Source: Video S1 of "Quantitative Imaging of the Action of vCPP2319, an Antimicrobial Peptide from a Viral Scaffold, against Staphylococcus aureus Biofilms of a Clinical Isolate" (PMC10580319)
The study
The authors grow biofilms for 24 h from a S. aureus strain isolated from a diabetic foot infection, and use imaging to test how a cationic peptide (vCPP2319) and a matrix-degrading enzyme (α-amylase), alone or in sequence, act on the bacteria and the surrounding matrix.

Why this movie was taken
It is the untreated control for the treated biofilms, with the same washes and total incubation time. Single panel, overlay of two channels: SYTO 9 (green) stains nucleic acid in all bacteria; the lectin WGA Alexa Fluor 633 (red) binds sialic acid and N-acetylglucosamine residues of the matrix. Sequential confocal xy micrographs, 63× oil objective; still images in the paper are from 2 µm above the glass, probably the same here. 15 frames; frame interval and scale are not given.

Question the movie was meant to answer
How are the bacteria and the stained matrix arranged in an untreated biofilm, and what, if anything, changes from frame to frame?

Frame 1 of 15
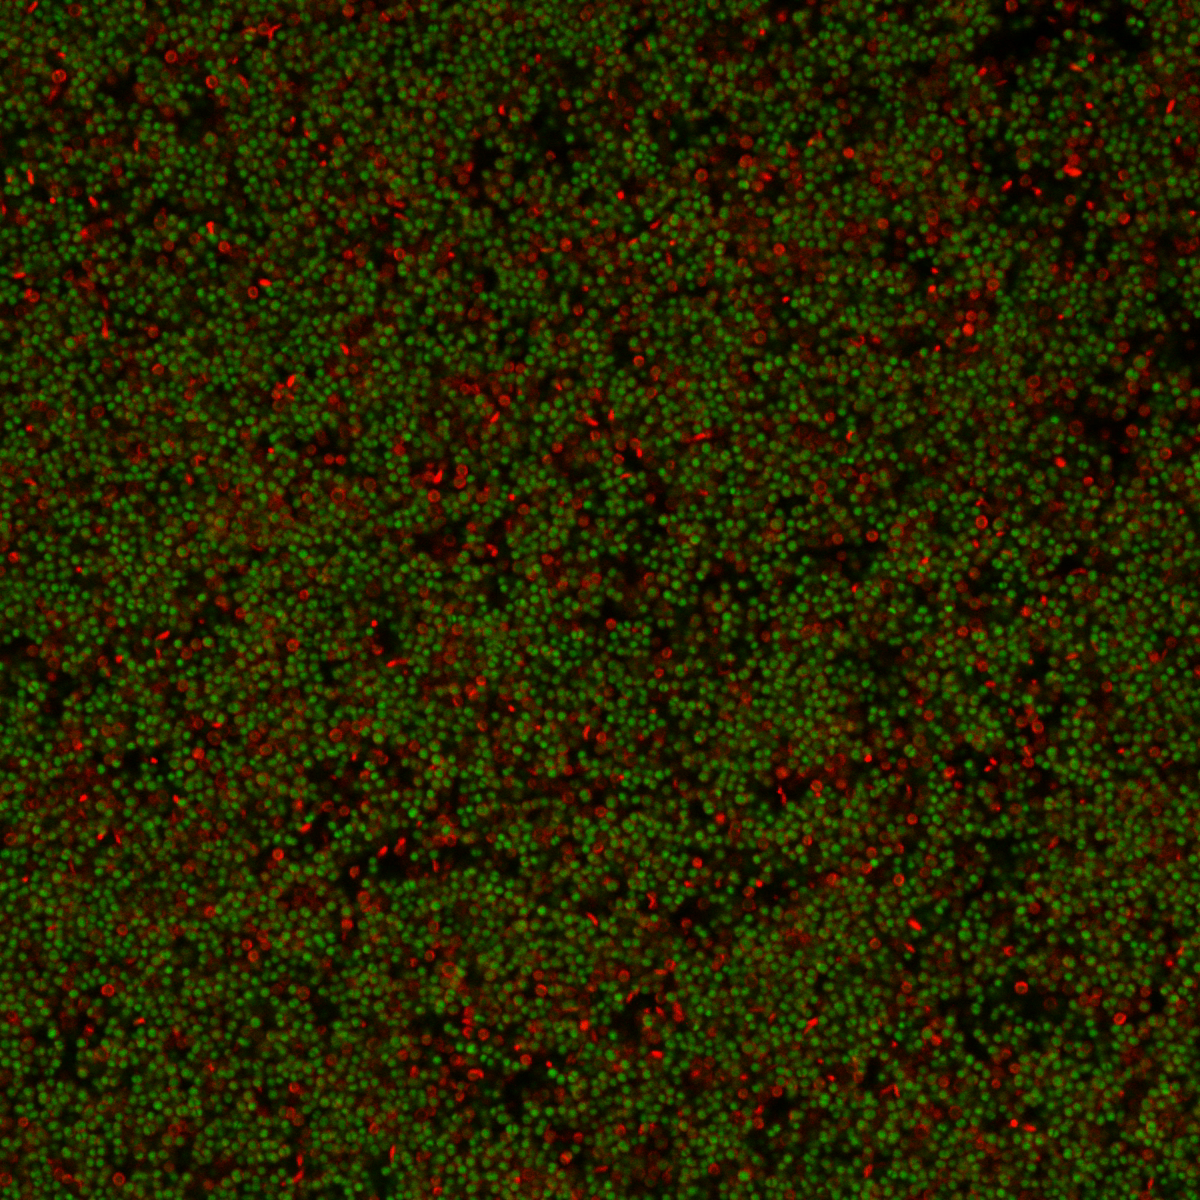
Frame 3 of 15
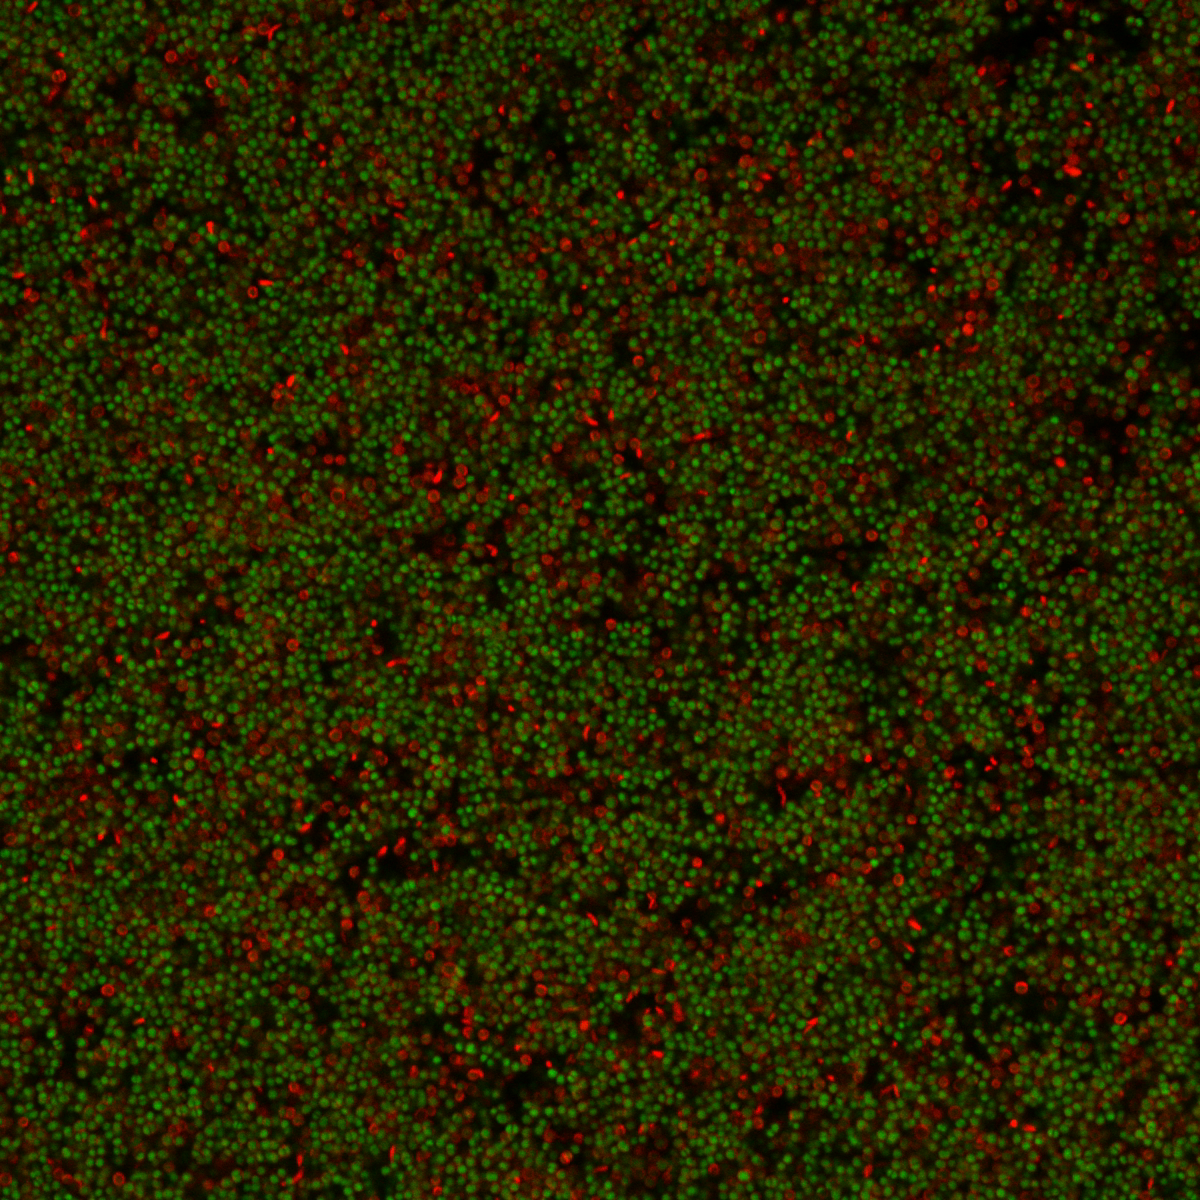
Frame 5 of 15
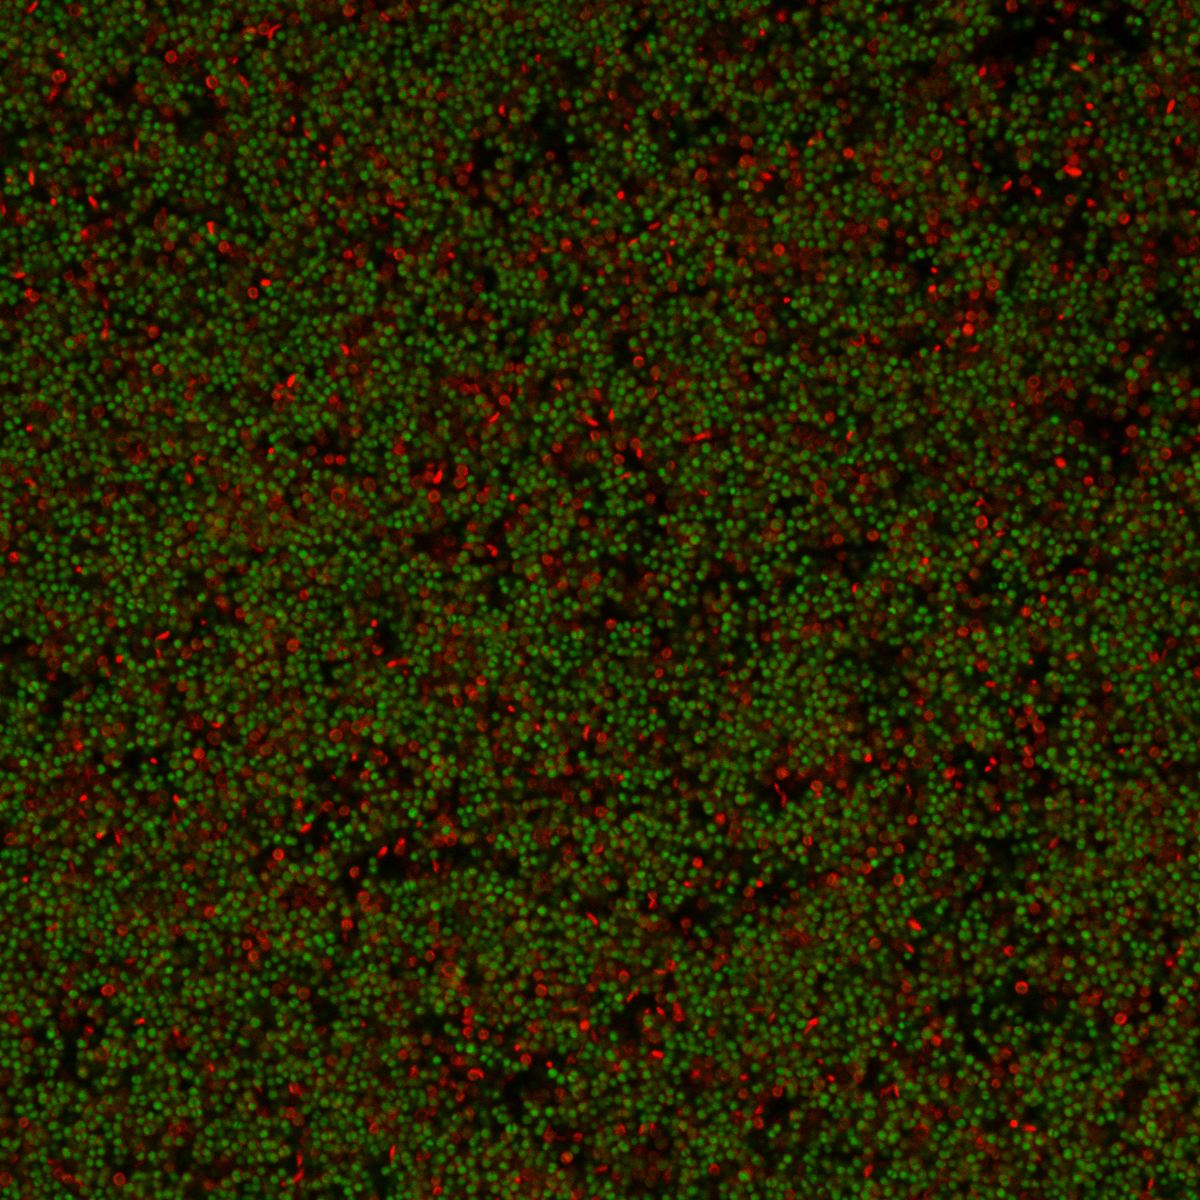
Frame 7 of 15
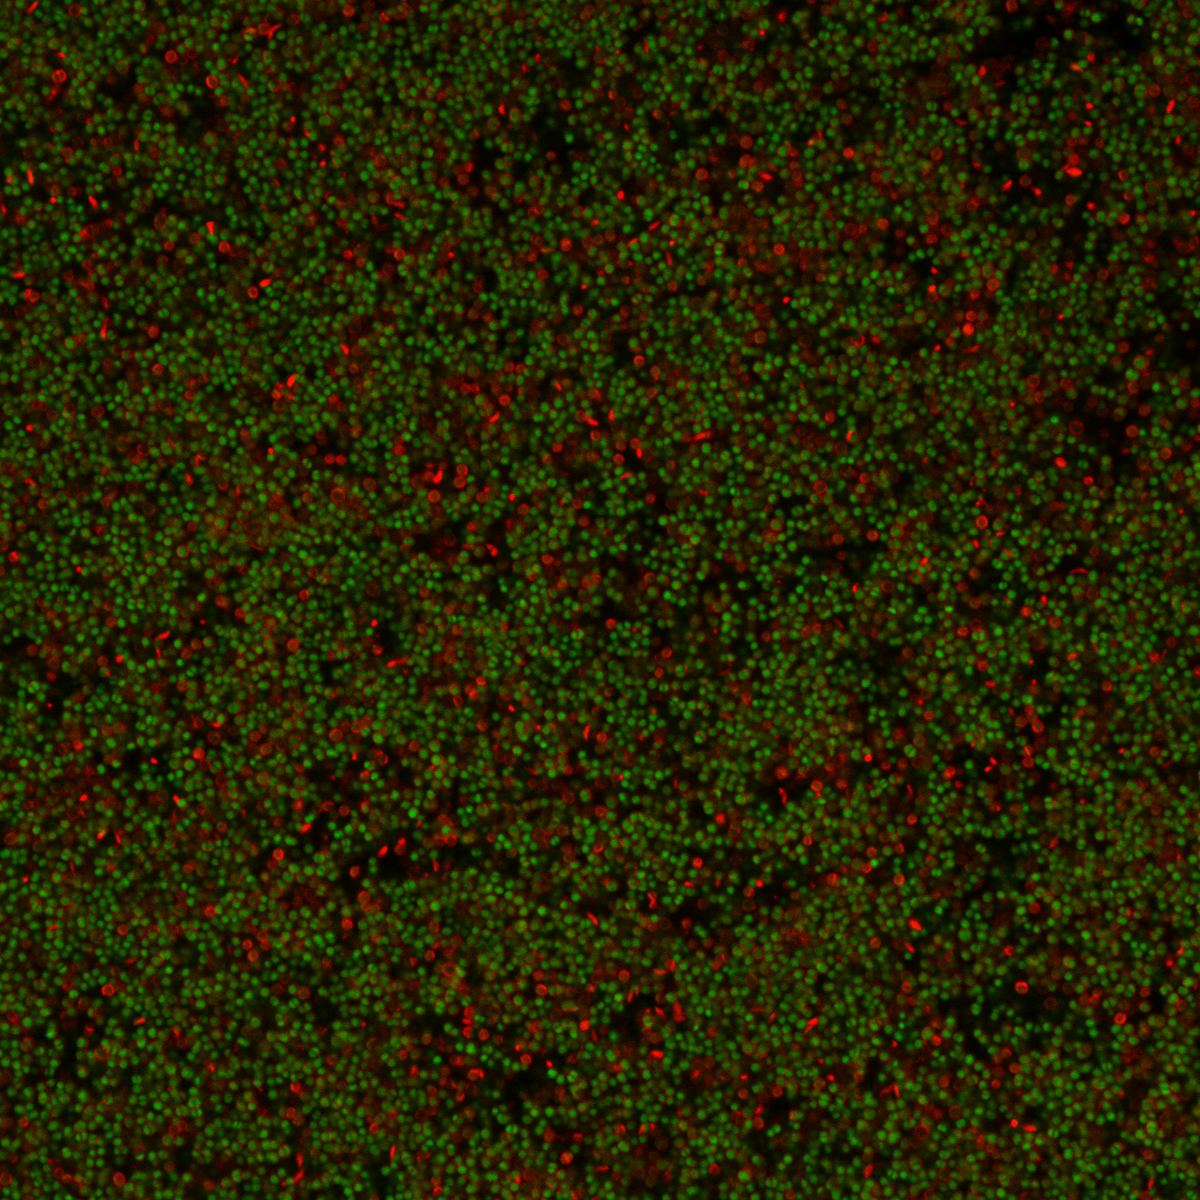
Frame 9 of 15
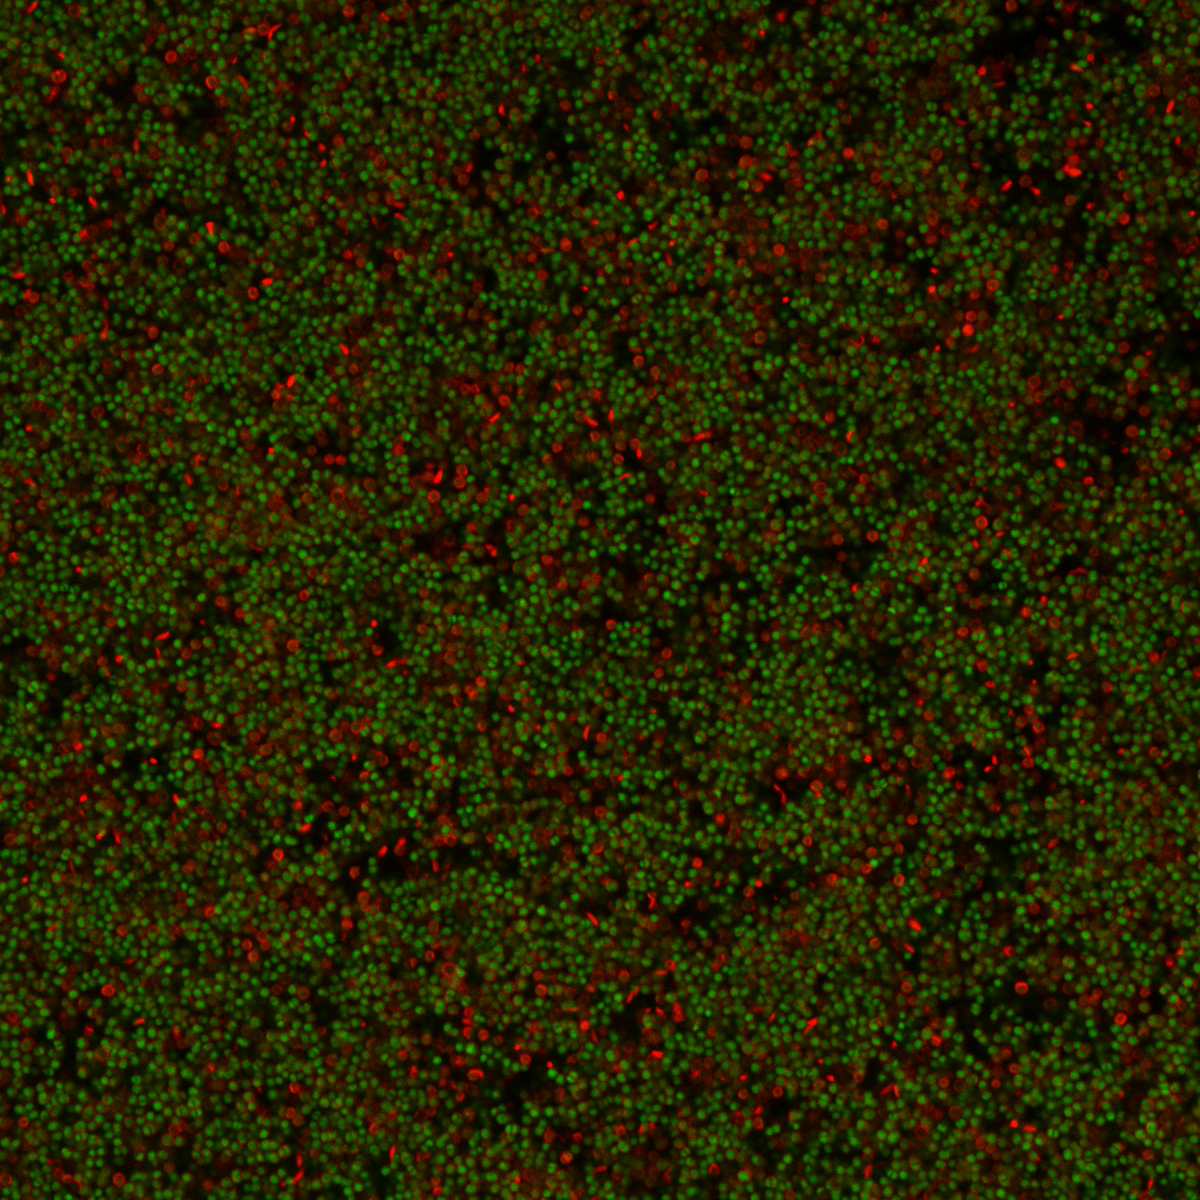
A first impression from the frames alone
A subset of coccus-sized walls binds WGA strongly but holds little SYTO 9. The rings keep their places in all frames and their median SYTO 9 signal is about a quarter of that in cocci, while most filled cells show little WGA outline. Empty walls retained as structural parts would mean the biofilm is partly built from its own ghosts. A second reading is that death unmasks WGA sites by removing surface proteins or opening the inner wall face, making WGA partly a marker of damaged cells rather than of matrix. That would change how loss or gain of the matrix signal after treatment is read. No fader was seen to become a ring, so the link to lysis is inference, and uneven lectin access is possible.

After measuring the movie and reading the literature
Brightest lectin-stained rings hold little DNA stain
In one untreated Staphylococcus aureus biofilm image, only 9 of the 162 cell-sized rings that bind the matrix lectin most strongly hold a normal amount of DNA stain, as expected if much of the brightest "matrix" signal is the walls of emptied cells.

The cause is untested: no impermeant dye, membrane dye, lysed-cell control or mutant is available, and there is a single untreated field. What follows is a pattern in one static image, with inference marked.

The authors stained a 24-h S. aureus biofilm with SYTO 9 and the lectin WGA, reading red as polysaccharide matrix. At cell scale the brightest red outlines coccus-sized rings and short bars. Only 9 of 162 bright rings hold a normal SYTO 9 filling, against 27 expected from nearby positions (16.6%). The relation is graded: 797 of 1,212 dim rings are filled, 59 of 178 at intermediate brightness, and 0 of 43 of the brightest. Dim rings being filled shows that the channels share a plane and the method finds filled cells. The result holds in single frames, in all four quadrants, and without any ring criterion (6 of 618 bright blobs).

Three facts narrow it. Bright rings are not black: they keep about a third of a coccus's green. Most empty-looking rings are not bright (130 of 1,067 are), and half of filled cells have a faint outline. So emptiness does not by itself make a wall bright, though bright walls are almost always poor in SYTO 9.

The best reading, inferred, is walls of emptied cells. Bright rings are slightly smaller than filled ones (4.0 against 4.5 px), and the bars, none of 91 filled, are too thin for turgid spheres. Collapse fits; shed wall pieces could give some bars, and grazing sections some small rings. Uneven access is disfavoured beyond 14 px, though the nearest neighbours are brighter, probably by spill. PNAG-rich, SYTO-poor live cells remain possible.

The larger claims must shrink. Bright objects carry 15% of red, so most "matrix" signal lies elsewhere, and no structural role was tested. Dyes went on before treatment, so death during treatment could not unmask new lectin sites in this experiment. The bright class is missing from all three treated movies, and the sequential one shows the opposite trend; they are dimmer and of unknown scaling, so I cannot say why.

The paper does not mention or plot this; Figs 3, 4, 5 and S4 were viewed. DNA-free S. aureus cells viewed with WGA are known from a planktonic mutant, and WGA is known to bind peptidoglycan. What may be new is that DNA-poor walls are the brightest WGA objects in an untreated biofilm. It is a real, modest caution about a common stain.

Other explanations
1. Live PNAG- or capsule-rich cells that take up little SYTO 9 (12%). PNAG binds WGA. Against: bars; only 9/162 bright filled rings. Not excluded.
2. Grazing sections: a wall cut near its pole gives a smaller, brighter outline with less cytoplasm (8%). For: bright rings are smaller (4.0 against 4.5 px). Against: rims reach 3.4 times the filled-cell rim, the treated movies have normal cells but almost no such tail, and bars are unexplained.
3. Uneven lectin access (8%). For: bright empty rings sit in slightly sparser spots (33 against 40). Against: filled cells 14-18 px from one have rims of 48 against 46 far away, and filled rims are dimmer in sparse (44) than dense places (50). At 10-14 px they are brighter (62.5, n=19), probably spill but counted against me.
4. Label history (10%, overlaps others). Dyes were applied for 15 min before two 4-h incubations: bright walls may be those that neither grew nor shed label, and SYTO 9 may have left cells dying later.
5. Misregistration or codec colour mixing (3%). Against: dim rings do contain cocci (66%), offset about 1 px, luma at bright centres 43 against 74 expected if filled.
6. Shed caps or septal plates: may explain some bars (about 30%), not closed rings.

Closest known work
NEAREST: PMC6760813 (opened passages). Planktonic S. aureus clpX mutants: WGA-488 marks peripheral wall, Hoechst scores lysed and anucleate cells, TEM shows ghosts. Same: S. aureus walls without DNA, seen with WGA. Left as new: untreated biofilm of a clinical isolate, and that the brightest WGA rings are the DNA-poor ones; the passages read do not compare WGA brightness.
PMC12284284 (opened passage): hollow SYTO 9 rings, "ghost"-like, in ethanol-treated early S. aureus biofilm; no WGA found by keyword.
PMC4070908 (opened): S. epidermidis aggregates with walls of lysed-cell remnants; WGA labelled them in only one of five tries, which speaks against a general rule.
PMC9849195 (opened): WGA stains empty but not filled chytrid sporangia in some live samples; parallel in another organism.
PMC7177611 (opened): WGA binds PNAG and also peptidoglycan, so it is not matrix-specific.
PMC3228820 (opened): wall teichoic acid limits a peptidoglycan-binding protein; possible mechanism only.
PMC3409170, PMC10003762, PMC7333439 (opened at keywords): no WGA-bright ghosts in passages seen.

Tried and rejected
Drift, saturation and bleaching: negligible. Flip, rotation and transpose nulls: median green in bright rings is no lower than random, so the median alone does not show exclusion; the filled fraction does. Gap access and neighbours: no support beyond 14 px, raised at 10-14 px. Red bleed into green: not within bright rings; away from cocci, green rises from 10 to 16-17 with red then levels off, so a small mixing or haze term exists. Faders: 12 of 6,179 filled cells fell below half their green; local red in the 12 faders listed stayed at 0.80-1.01, none became a bright ring; with free lectin washed out this cannot test unmasking. Treated movies: no bright empty class.

